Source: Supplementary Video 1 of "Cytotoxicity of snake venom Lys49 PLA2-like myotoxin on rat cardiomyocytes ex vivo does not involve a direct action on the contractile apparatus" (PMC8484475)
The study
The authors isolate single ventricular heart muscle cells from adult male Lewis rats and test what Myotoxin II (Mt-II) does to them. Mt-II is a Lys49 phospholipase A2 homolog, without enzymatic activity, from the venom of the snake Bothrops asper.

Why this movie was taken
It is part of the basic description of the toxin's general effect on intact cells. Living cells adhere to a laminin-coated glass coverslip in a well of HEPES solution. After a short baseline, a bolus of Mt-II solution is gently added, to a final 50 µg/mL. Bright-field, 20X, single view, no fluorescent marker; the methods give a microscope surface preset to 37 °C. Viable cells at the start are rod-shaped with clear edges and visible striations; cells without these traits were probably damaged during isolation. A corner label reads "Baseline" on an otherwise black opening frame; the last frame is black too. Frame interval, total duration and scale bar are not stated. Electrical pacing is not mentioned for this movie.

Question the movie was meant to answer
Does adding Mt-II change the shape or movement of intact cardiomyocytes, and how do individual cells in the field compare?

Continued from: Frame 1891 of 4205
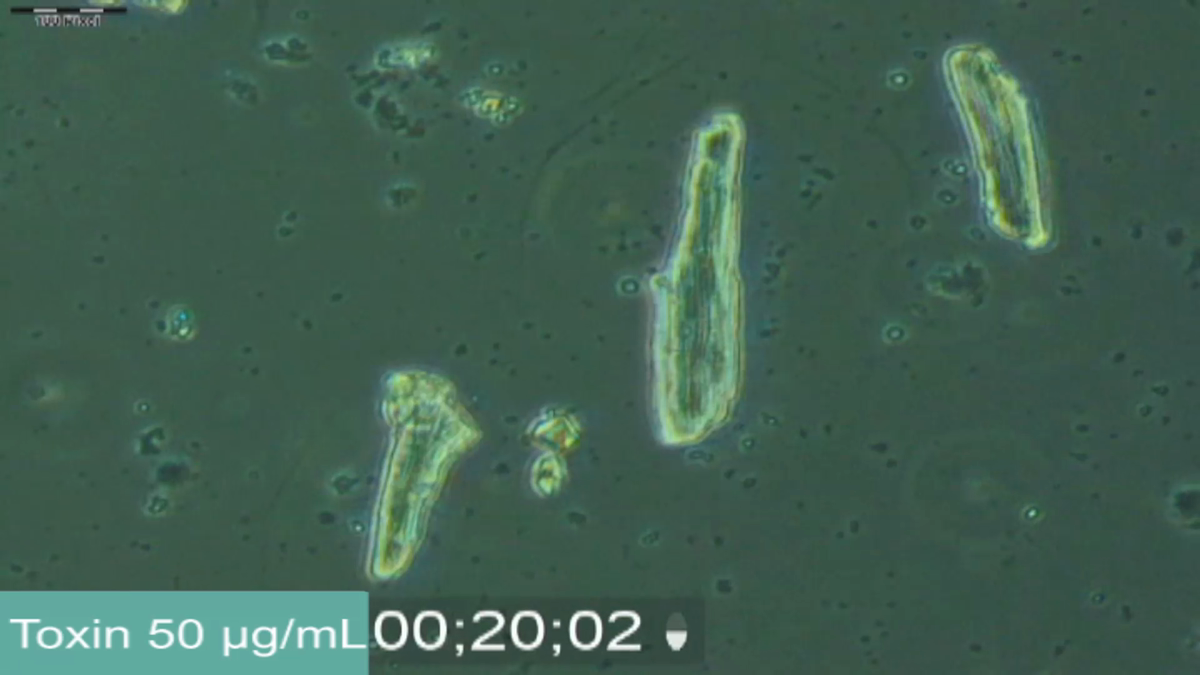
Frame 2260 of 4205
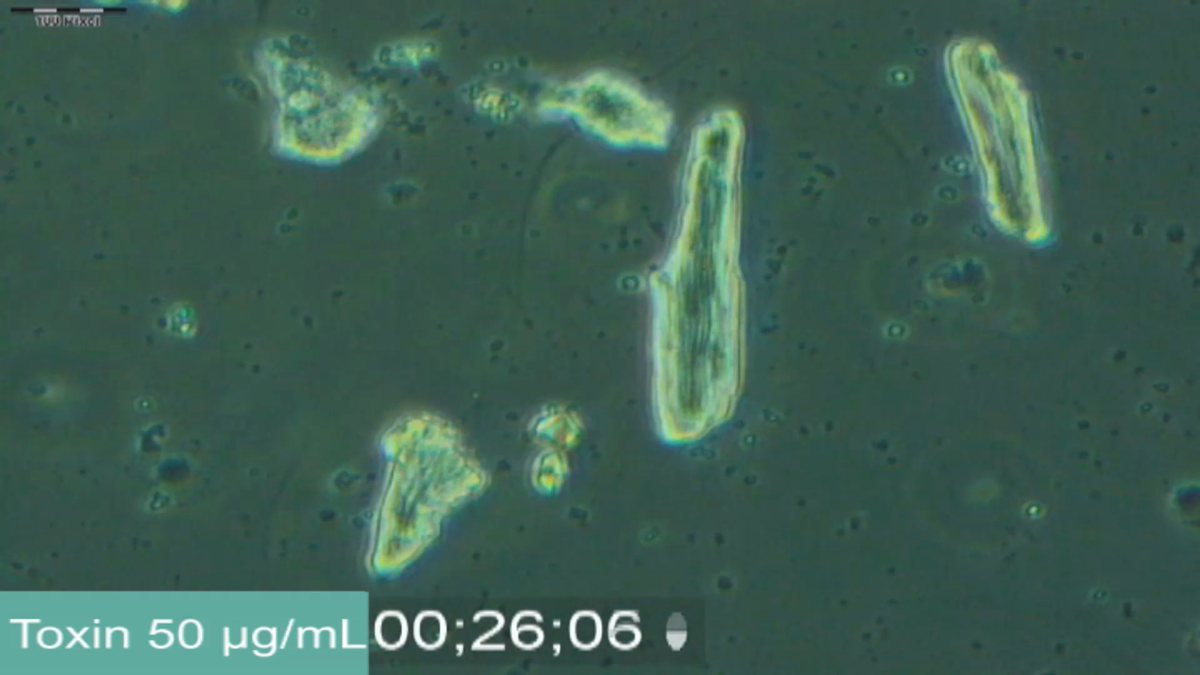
The narrower cardiomyocyte collapses quickly while still twitching, losing between a fifth and a quarter of its resting length over six clock seconds. It shortens little at first, then draws in steadily and slows near the end, never regaining its length. Nearly all of the lasting loss comes from the capped end. The opposite tip holds its average place relative to the fragments but jerks inward with every twitch, three or more times per clock second, in step with the other end. The straight shaft crumples into a granular wedge, consistent with a hypercontracture front reaching its last ordered sarcomeres, probably as calcium overload spreads from the injured end. Because the wedge keeps contracting and partly relaxing, some sarcomeres still have ATP and are not in rigor; the late slowing more likely means that few extensible sarcomeres remain.

Two compact, granular bodies arrive from out of focus and settle beside the wider rod. They were carried in already misshapen, so isolation damage is as possible as toxin.

The fourth rod goes on twitching without clear lasting shortening, and the wider rod keeps its length and its shoulder bump, still without visible contracture.

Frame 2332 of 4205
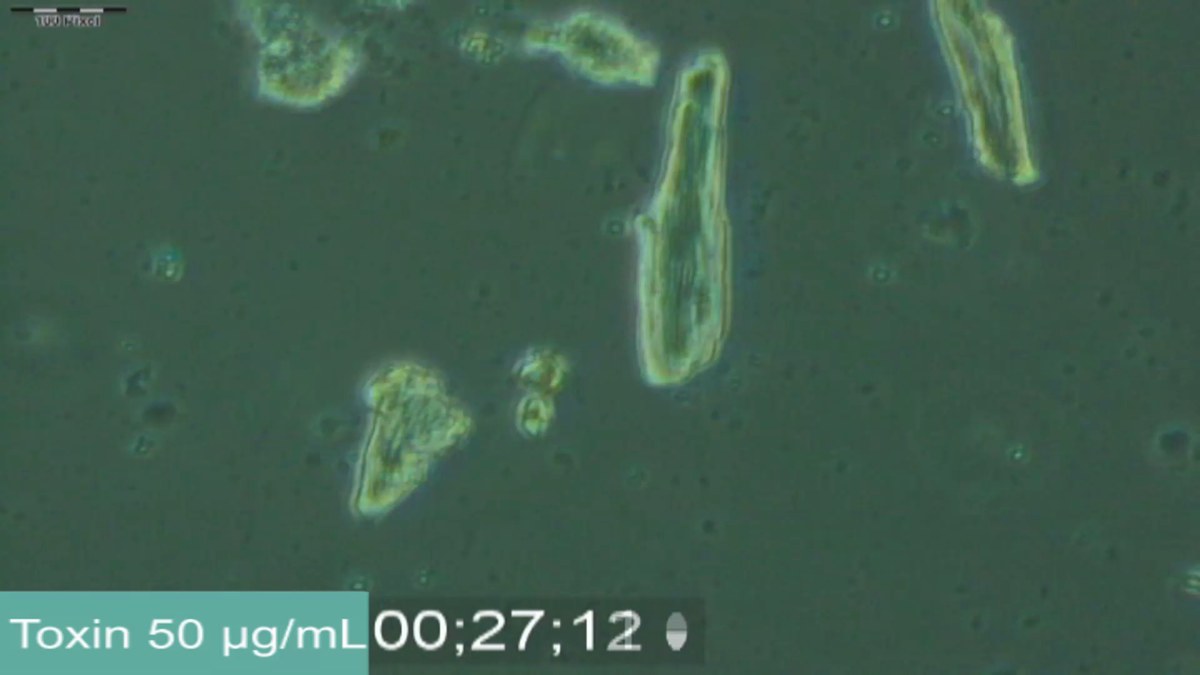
The narrower cardiomyocyte shortens only slightly further after the rapid collapse, but it is still twitching. Over about 1.2 clock seconds its resting length falls by at most about a twentieth, close to what can be measured, and on top of this the granular wedge contracts and relaxes by a few per cent. It does not recover its earlier length. The slowing fits sarcomeres already compacted near their limit, while the twitches show that some still respond to calcium that rises and falls, so the cell is neither fully lysed nor locked in rigor.

The wider rod keeps its length, lengthwise streaks and shoulder outline, and all of these return intact after a brief loss of focus. That makes swelling or lysis unlikely as the cause of the momentary blur. The fourth rod's far end has left view, so its length cannot be judged. The two granular bodies near the wider rod stay compact, consistent with cells already past any contractile response. The field moves as a whole, so the cells' shared displacement is not their own movement.

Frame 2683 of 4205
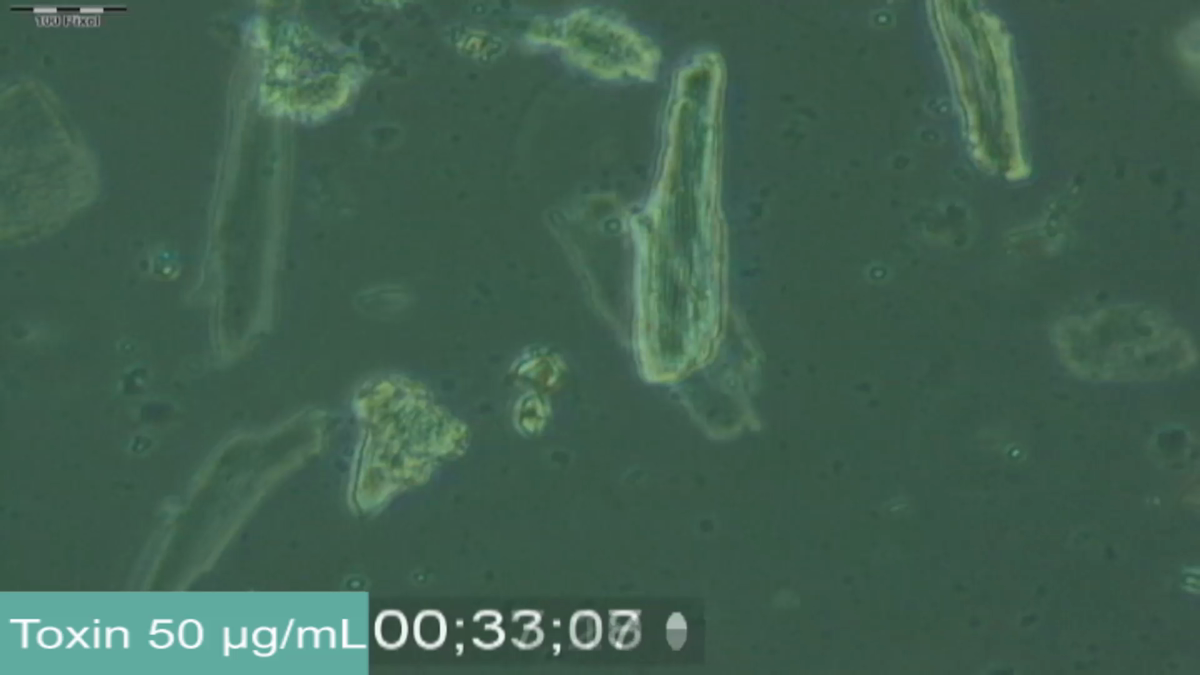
The narrower cardiomyocyte is still twitching as a granular wedge, and its contracture creeps on. Over about six clock seconds the resting length falls by roughly another tenth, ever more slowly, and its remaining tip creeps inward slightly. Around that trend the two ends still jerk together and apart about three times per clock second, by 4–5% of the now short length. So even this collapsed cell has sarcomeres that contract and partly relax, and probably a sarcoplasmic reticulum that still cycles calcium. Its shape is set by sarcomeres that no longer re-extend; rigor may hold some of them, but not the whole cell.

The fourth rod's visible end flicks to and fro even faster than before, sideways as well as along the cell, which fits a cell being driven harder by calcium but not yet collapsing. The wider rod keeps its length, lengthwise streaks and shoulder outline, with only small sideways flicks of its narrow end. Neighbours in one bath thus range from collapse to frequent twitching to near stillness.

The pale, overlapping rods and rounded bodies that appear only at the end are another field fading in, not lysed ghosts, so their condition must wait.

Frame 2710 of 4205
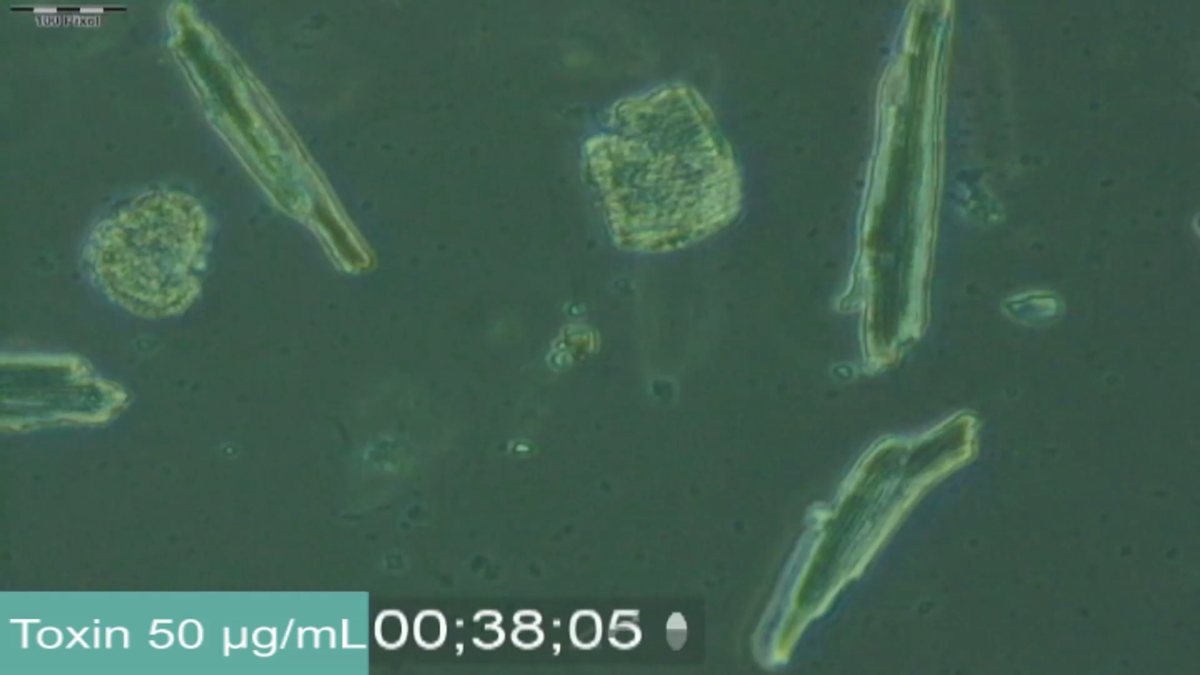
The preparation now shows different cardiomyocytes under the same toxin bath, and they again differ sharply in state. The previous field dissolves away, confirming that the pale shapes in my last note were incoming cells, and the wider rod's fading is therefore not lysis. It was last seen clearly still rod-shaped.

In the new field, several myocytes keep long outlines with lengthwise streaks, so calcium overload, if any, has not yet forced visible shortening. One of these is bent, and the longest has a small side projection that could be a bleb, a torn branch or debris. A rounded granular cell and a squarish, coarsely banded cell look hypercontracted, the bands perhaps being compacted sarcomeres or folded membrane. With no baseline for them, isolation damage is as possible as Mt-II.

None changes shape once the field settles. The clock jumps about five seconds during this brief transition, so it does not run continuously with playback.

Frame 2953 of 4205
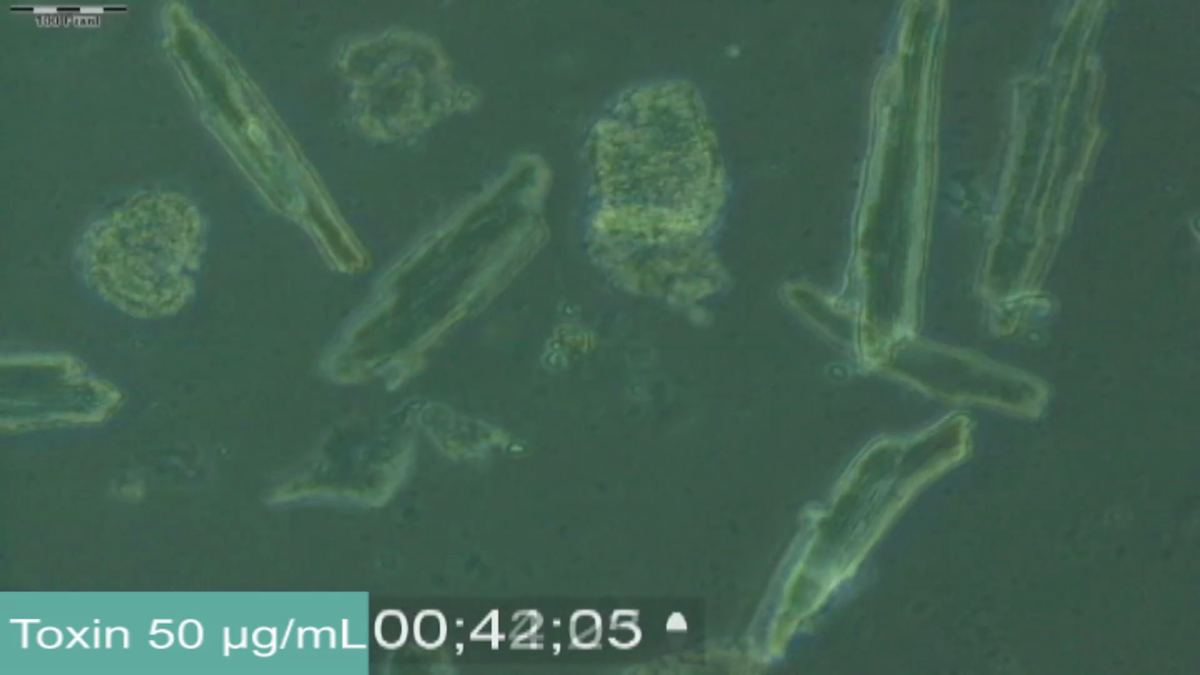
The cardiomyocytes of this field divide into twitching, slowly contracting and still cells. A rod only partly in view at the field's edge jerks its end in and out about twice per clock second, by a small distance, with no lasting retreat; calcium waves are probably running through it as in the first field. The squarish, already misshapen cell does not twitch but narrows by roughly a tenth over about four clock seconds, more in the first half, with no rebound, and its coarse banding becomes more granular. If its myofibrils run across that width, this is late compaction of disordered sarcomeres under continued calcium or rigor. Rolling or partial detachment could also narrow the outline, and without a baseline Mt-II cannot be separated from earlier damage as the trigger.

The rounded cell keeps its size and stays still, consistent with having reached its limit. The longest rod and the straight diagonal one show no twitch and keep their length and streaks; one end of the bent rod moves slightly. Any leak in these cells remains too small to force visible contracture.

The lobe beneath the squarish cell and the faint overlapping rods appear only as another field dissolves in, so they are not blebs or ghosts.

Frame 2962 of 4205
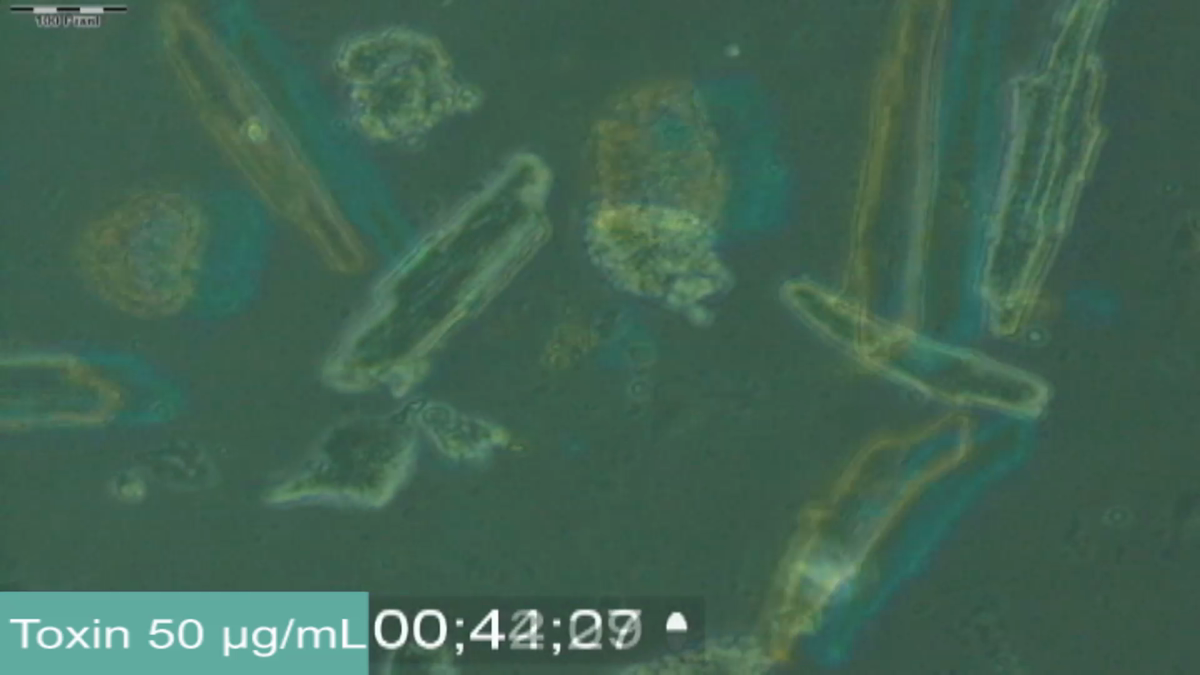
The cardiomyocytes show no new contraction here; one field is replacing another under the same toxin bath. The outgoing rods, rounded cell and squarish cell all fade with the same sideways offset and tinted shadow, so this is a field shift within the dissolve, not cytoplasm leaking from lysed cells. The squarish cell is lost before its slow contracture shows an end point.

The incoming population is again mixed. At least three myocytes remain elongated, two with lengthwise streaks, so their myofibrils are probably still aligned and any calcium entry has not yet collapsed them. One has ragged ends, perhaps from separation at intercalated discs. Two compact granular bodies, one with small knobs that may be blebs, look like hypercontracted myocytes, while an angular body could be a torn cell. None changes shape as it becomes clearer, and without a baseline for them, Mt-II cannot be separated from isolation damage. The overlapping clocks give no reliable elapsed time.

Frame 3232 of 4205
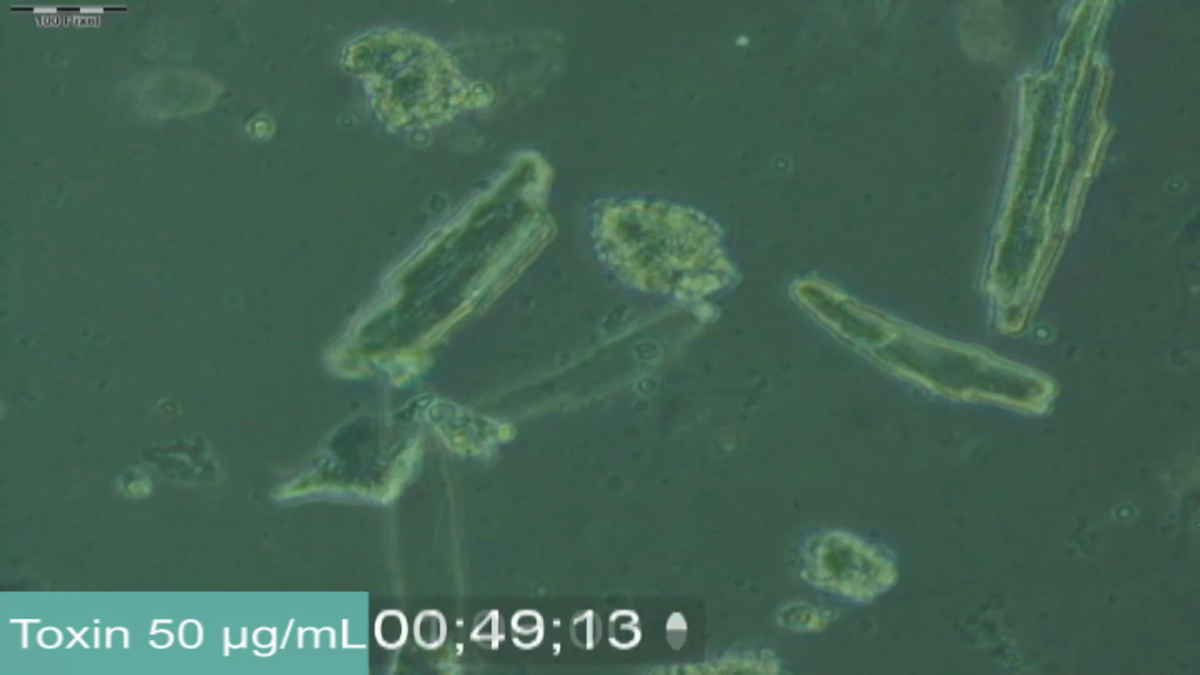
Two of the three rods in this third field are contracting repeatedly under Mt-II, so keeping a long outline does not mean being at rest. The broad rod with ragged ends jerks both ends in and out about three or more times per clock second, by several per cent of its length, and relengthens each time. The small rod twitches more slowly, a little over once per clock second, while the tall one shows no twitch. Their rates differ, so neither pacing nor shared flow is driving them. Spontaneous calcium waves are the likely cause: the sarcoplasmic reticulum is overfilled and releases again and again, yet enough calcium is still cleared for relaxation. By analogy with the first field's narrower cell, the broad rod may be on its way to contracture, but over about four and a half clock seconds it shows no clear lasting collapse.

The oval granular cell and its knobs do not change, so those knobs are not rapidly growing blebs. The other granular body changes outline only slightly, which could be late compaction or slight rolling. A further small granular body sharpens into focus, probably by settling, already compact.

The pale rod outlines at the end belong to another field dissolving in, not lysed ghosts.

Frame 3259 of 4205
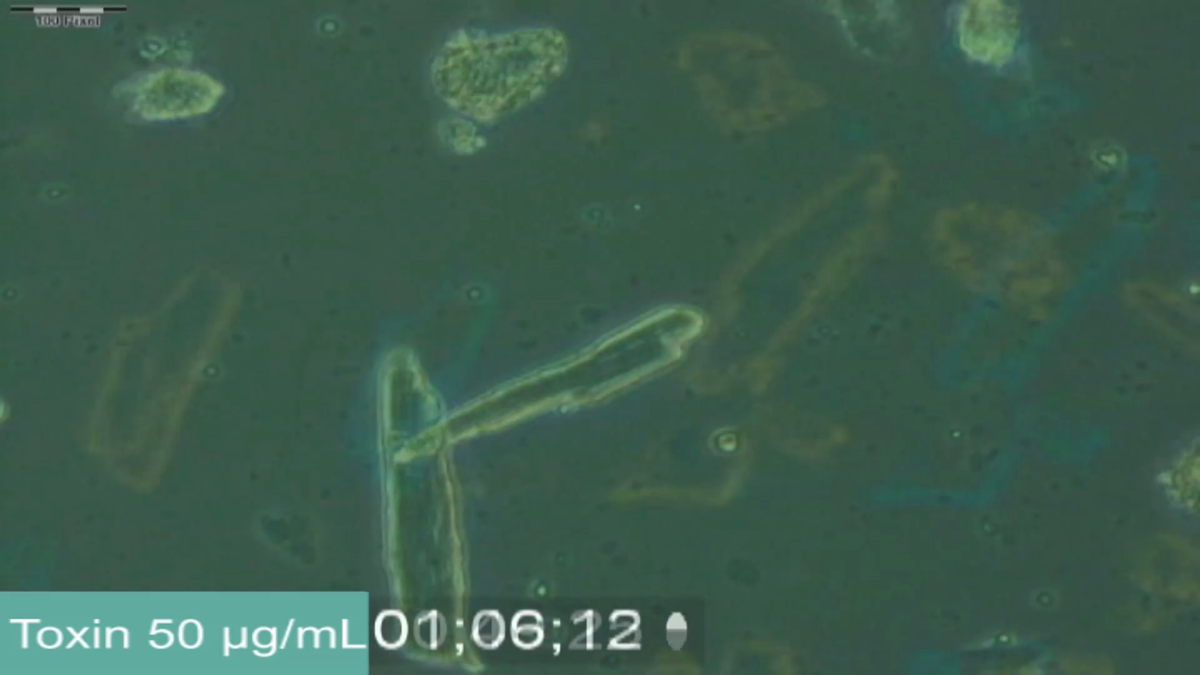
The cardiomyocytes show no new contraction here; a fourth field dissolves in, and some of its myocytes are still elongated at a clock reading of just over a minute. Two long, narrow rods with nearly continuous edges lie across one another, the tapered end of one over the other. Both keep their visible ends and outlines as they clear, so calcium entry, if any, has not yet driven sustained shortening. The crossing rod has faint lengthwise streaks and a step near its far end, perhaps a former intercalated-disc site. The overlap alone does not show gap-junction coupling.

Around them are several granular, compact bodies that look hypercontracted, one with a small knobbed lobe that may be a bleb or attached debris. Without a baseline, isolation damage remains as likely as Mt-II.

The previous rods were last seen still elongated, and their tinted outlines are remnants of the dissolve, not lysed ghosts. The clock skips about 17 seconds, so changes in between are unseen, and chosen fields cannot give a survival fraction.

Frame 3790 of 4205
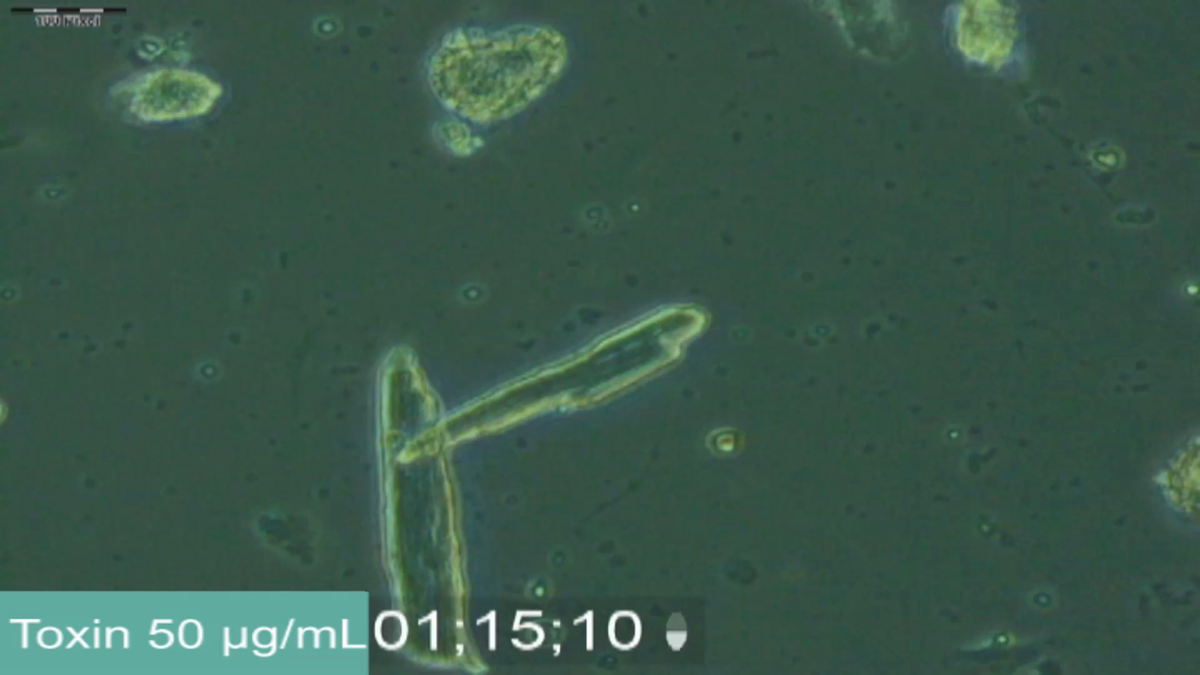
The two crossing cardiomyocytes twitch repeatedly under Mt-II but relengthen each time, so neither goes into contracture over about nine continuous clock seconds. The crossing rod's free end jerks in and out about three or more times per clock second, by about 2% of its length, in runs that grow and fade. Its tapered tip moves far less where it lies on its neighbour. The other rod draws in its upper end only about once every one to two clock seconds, gradually and then letting go. Touching cells with such different rhythms are not electrically driving one another in any obvious way; each probably generates its own calcium waves. Repeated full relaxation means that crossbridges have ATP and that calcium is still being cleared between waves, even if the sarcolemma is leaking. These cells are therefore active and possibly stressed, not resting. Some of this activity could be spontaneous, since a few cells twitched before toxin.

The granular bodies hold their outlines and do not move, and the small knobbed lobe does not enlarge, which makes a rapidly growing bleb unlikely. They are probably already compacted, so their stillness cannot reveal whether Mt-II or isolation caused the damage.

